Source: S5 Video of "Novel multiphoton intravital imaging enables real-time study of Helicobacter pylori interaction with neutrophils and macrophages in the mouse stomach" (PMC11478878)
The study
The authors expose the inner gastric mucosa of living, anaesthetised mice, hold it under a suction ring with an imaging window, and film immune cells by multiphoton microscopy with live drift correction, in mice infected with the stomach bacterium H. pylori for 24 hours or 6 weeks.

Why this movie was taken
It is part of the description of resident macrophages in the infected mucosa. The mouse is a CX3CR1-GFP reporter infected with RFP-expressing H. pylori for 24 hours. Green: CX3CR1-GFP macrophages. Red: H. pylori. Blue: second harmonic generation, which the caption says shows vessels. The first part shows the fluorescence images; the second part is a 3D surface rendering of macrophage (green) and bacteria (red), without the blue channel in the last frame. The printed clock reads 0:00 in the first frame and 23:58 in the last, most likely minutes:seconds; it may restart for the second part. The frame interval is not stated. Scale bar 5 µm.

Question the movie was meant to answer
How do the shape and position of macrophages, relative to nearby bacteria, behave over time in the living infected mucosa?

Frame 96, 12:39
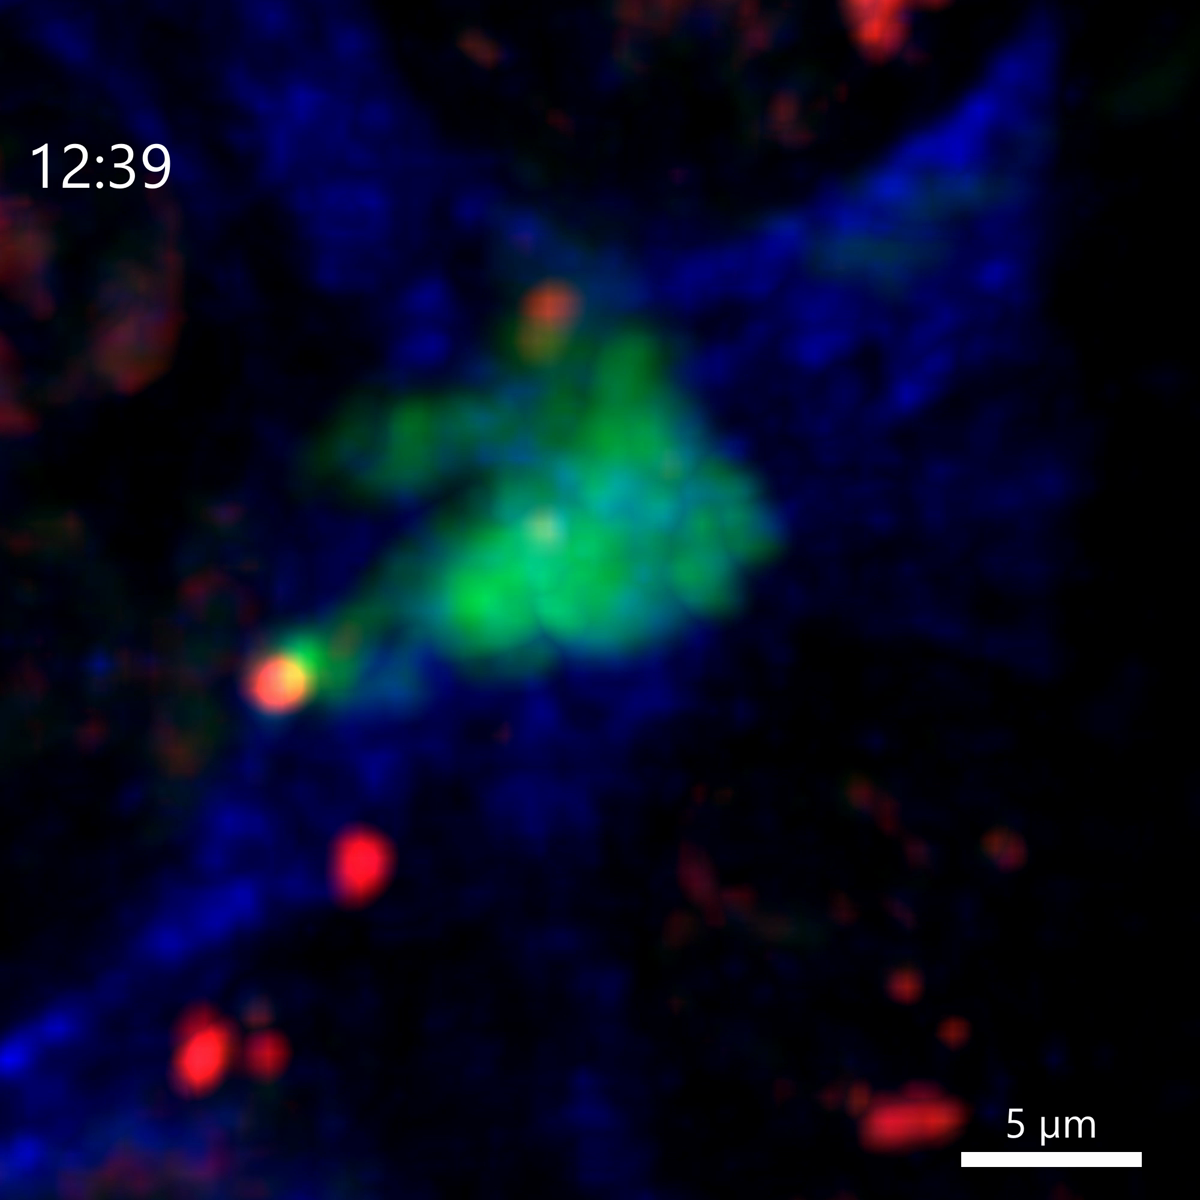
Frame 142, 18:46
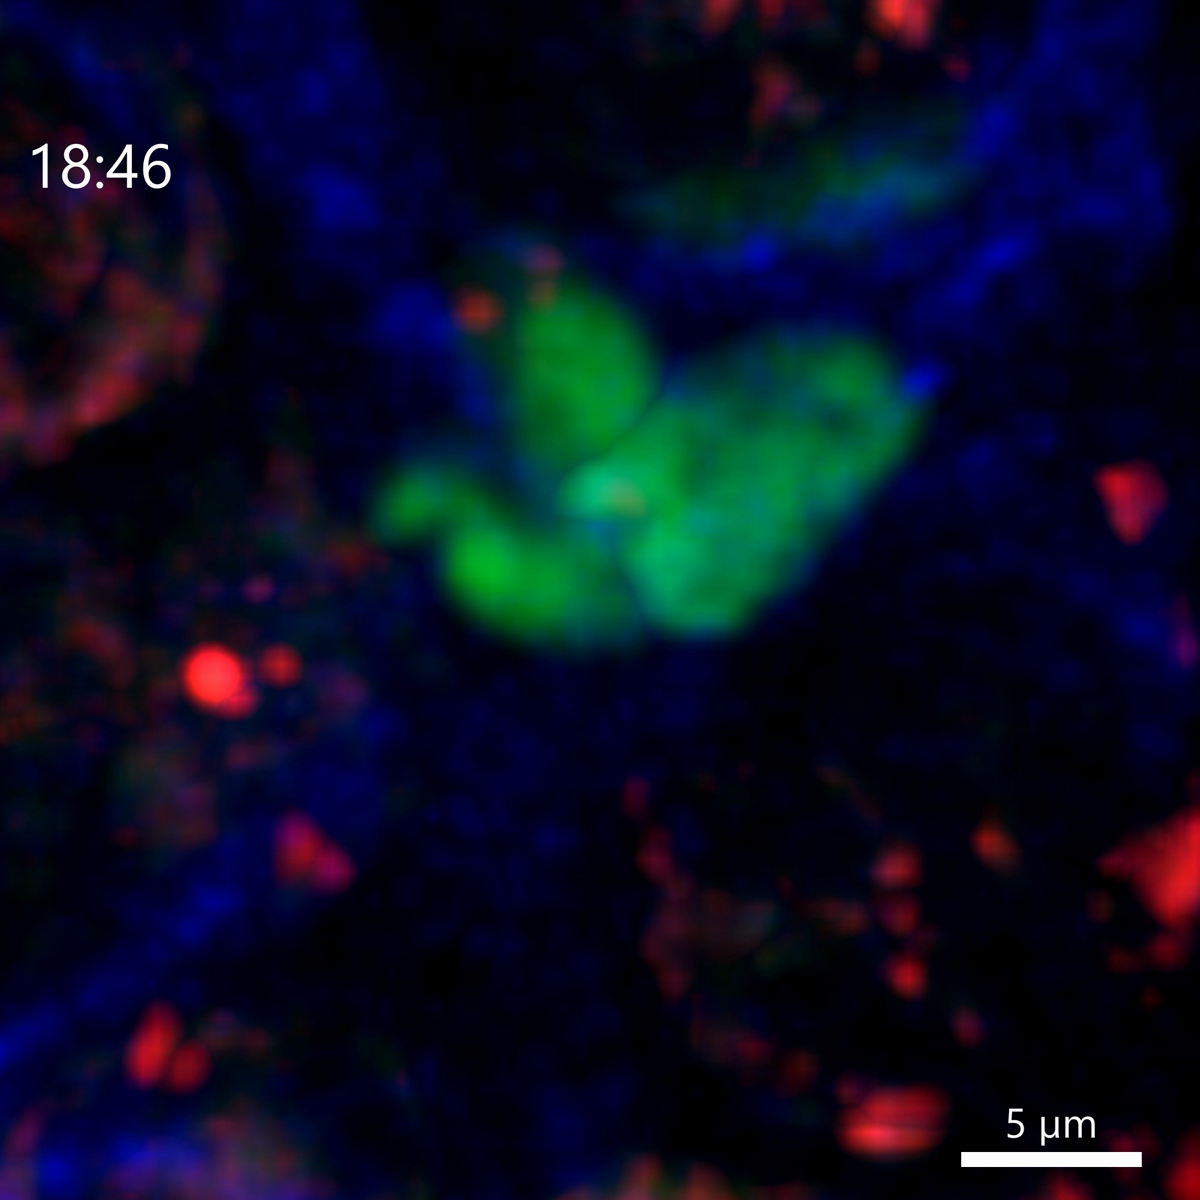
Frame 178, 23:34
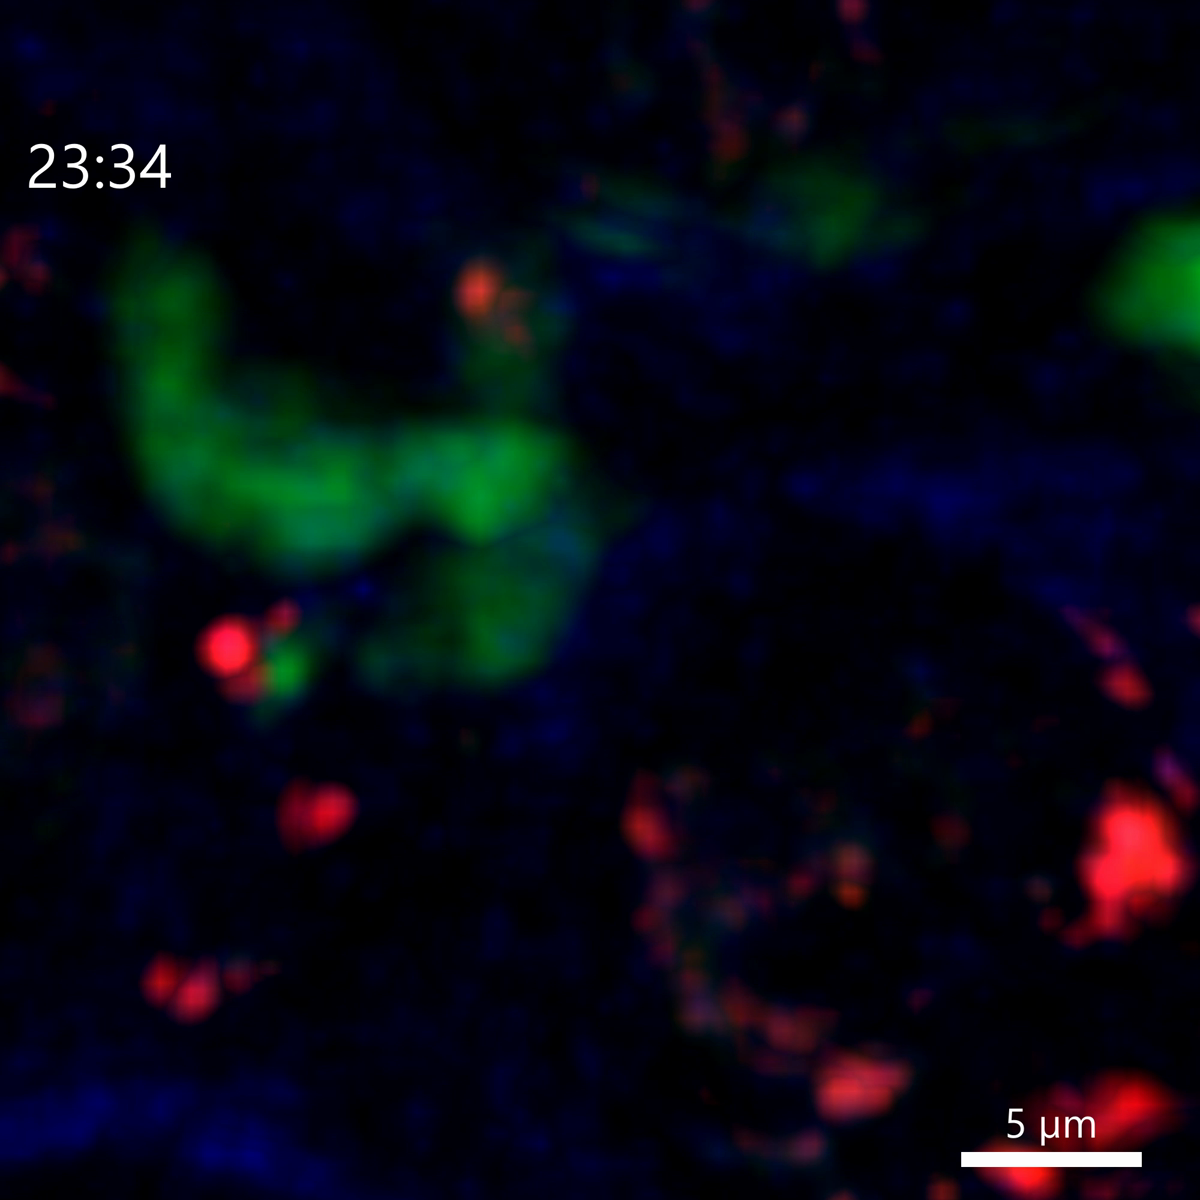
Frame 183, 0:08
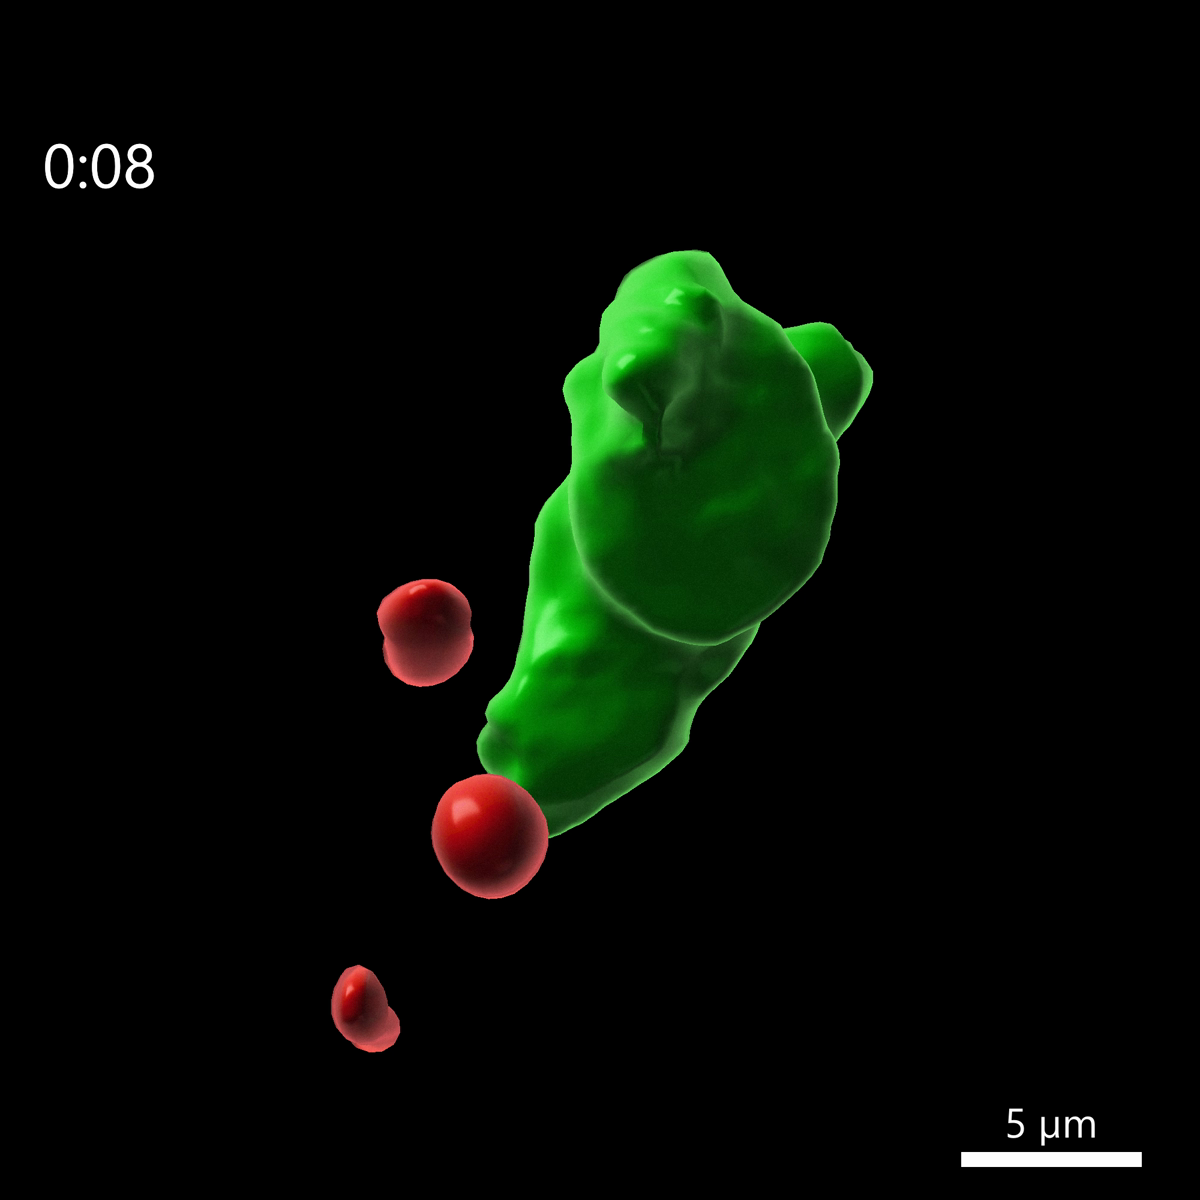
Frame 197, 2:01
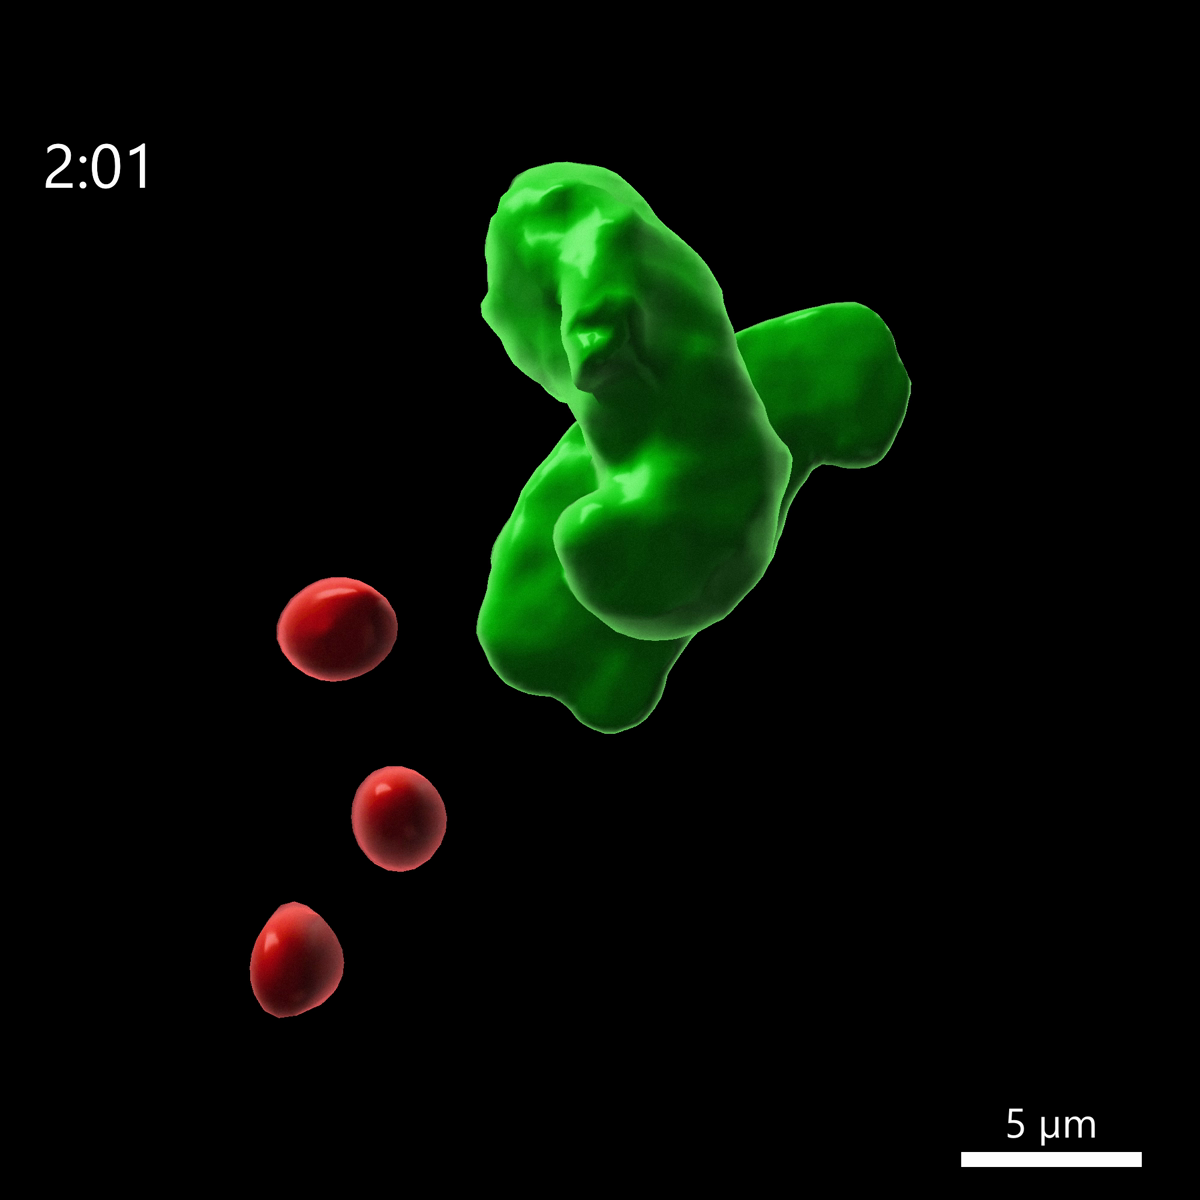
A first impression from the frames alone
The neighbour macrophage leaves an RFP body behind on a dim GFP-positive stalk. Seen: an RFP signal sits at one end of the curved neighbour from the first frame, through focus changes, to about 18:46. From 20:22 to 23:34 the bright cell bodies lie elsewhere, but the RFP signal remains on a faint GFP strand, with a diffuse RFP-containing patch beside it at 23:10. Its total displacement, roughly 4 µm, is similar to the shared drift of the three other RFP bodies. Inference: this body is anchored in tissue, and the neighbour was draped on it for many minutes before leaving. The stalk could be a trailing process still attached to the neighbour, a shed membrane footprint, or a third cell with low CX3CR1 expression, such as a dendritic cell or monocyte, that holds the bacterium. If so, each of the two macrophages had a long contact with its own RFP body and abandoned it. The published rendering leaves this RFP body out.

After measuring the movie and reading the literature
Immune cell shifts away from a fixed red spot
In one place in a living infected mouse stomach, a small red spot stays put on a faint green strand while the bright bulk of a macrophage that had covered it shifts a few micrometres away; which cell owns the strand, and whether the spot is a bacterium, cannot be told.

Two tests that this finding needs did not settle it. No result says which cell owns the faint strand, and no spectrum or stain says the red spot is H. pylori. What follows concerns one spot beside one cell in one movie; none of three other movies opened could test it.

What is seen is real. Two bright macrophages overlap. The curved neighbour carries a red spot just over a micrometre across at its upper end, present in 59 of 59 measured images. Late in the movie the bright bulk lies off the spot in 11 of 11 images, by 3.0-5.5 µm with a fixed GFP threshold and 1.3-5.0 µm with a half-maximum one. At a lower threshold the spot is still within connected green in 6 of 11. The left edge of the green mass is shifted 8-9 µm in 8 of 11. The spot follows the other red bodies, loosely: it scatters 1-2 µm late and crept about 2 µm in y earlier.

The strand is above most equidistant controls in 8 of 11 images, and matched by a fifth of them in 3. The path from the spot ends on neighbour-coloured green in 7 of 11 and on bluer green in 4, twice clearly on the other macrophage. The authors' surface model reaches the spot in 4 of 12 matched images, but there the two macrophages form one merged outline; in four late images with separate outlines neither reaches it. With steps of 2-3 µm in depth, continuity cannot be decided.

So 'leaves behind' is not shown. An attached process of the neighbour is my preferred account, at slightly less than even odds. In its favour, the bulk had already moved off by frames 120-130 and was over the spot again at 133-136. A third dim cell holding several red granules is the main rival; focus change and a detached footprint also remain. Anchoring and its cause are untested.

In the uninfected movie, 83 of 172 GFP objects contain static red signal, though an antibody dye was injected and display differs. The spot is greener per red than the other bodies, which surrounding GFP could explain.

The paper's passages and Fig 4A describe extension toward another red body and end before the late window. The nearest opened work shows neutrophil rears pinned at vessels while the cell stretches away. What would be new is a gastric macrophage with a red body at the pinned end, in a single example. Re-segmenting the raw stacks at a low GFP threshold and recording the spot's spectrum would decide both open points.

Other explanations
1. A third, dim GFP cell holding the red granules, over which the neighbour was draped (the first reader's own option): about 0.27. For: several red granules and a diffuse patch cluster there; dim green extends beyond the spot; 8 of 12 renderings and all 4 with separate outlines leave it unjoined. Against: no separate outline is resolved; 4 of 12 rendered joins.

2. Blur, or a shift of the imaged volume rather than true movement: about 0.18. For: large shape jumps between 24 s stacks, dimming GFP, coarse z-step, 3 of 11 images in which controls often match the link, left edge unshifted in 3 of 11. Against: 8 of 11 images beat controls; the half-maximum threshold still gives separation in 11 of 11.

3. Detached footprint: about 0.10. Some green bridges the gap in 11 of 11 late images, but its weakest point can be low (20-63), so a gap is not excluded.

Identity of the red spot, a separate question: H. pylori about 0.5, autofluorescent or other material about 0.5. In uninfected S2, 83 of 172 GFP objects (48%) contain static red-channel signal; Ly6G-PE had been injected and scaling differs, so this raises doubt only. Green/red late is 0.29 against 0.06-0.19 for the other three bodies, which local GFP can explain; blue/red is similar (0.24 vs 0.23-0.35). No spectrum is available.

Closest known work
Nearest opened: PMC10431918 - neutrophil rears stay trapped at the vessel basement membrane and stretch before detaching in vivo. Same: one end pinned, bulk moves. Differs: neutrophils, vessel exit, no cargo. Left as new if the reading holds: a gastric macrophage, with a red body at the pinned end, in one cell.
PMC11478878 (source, opened): same movie, reports extension to another red body only.
PMC6746390 (opened): drawn-out phagocyte tethers around spore transfer in zebrafish. Same: tether at cargo. Differs: hand-over between two cells, fungal spores.
PMC7067862 (opened): intestinal CX3CR1+ macrophages adhere to vessels in a contact network and were not seen to patrol. Same: fixed, contacting cells. Differs: gut; no pinned process in the passages read.
PMC11473597, PMC9786993 (abstracts only): migrasomes and retraction fibres left by migrating cells; detachment is not shown here.

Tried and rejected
Blur as the sole source of the strand: not favoured in 8 of 11 images, not excluded in 3 of 11.
Red spot as GFP bleed-through: rejected late, red exceeds local green.
Green at the spot as red bleed: two red bodies have G/R 0.06-0.08, predicting at most about 15 against 40-79.
Colour as a test of ownership: failed, background blue raises strand B/G in 11 of 11.
Rendered join as proof of ownership: dropped, outlines merged in all 4.
My first draft said the left-edge shift held through the late window; it holds in 8 of 11.
A rendering overlay at offset 180 was misaligned, redone at 179. One paper opened by a wrong id was irrelevant.

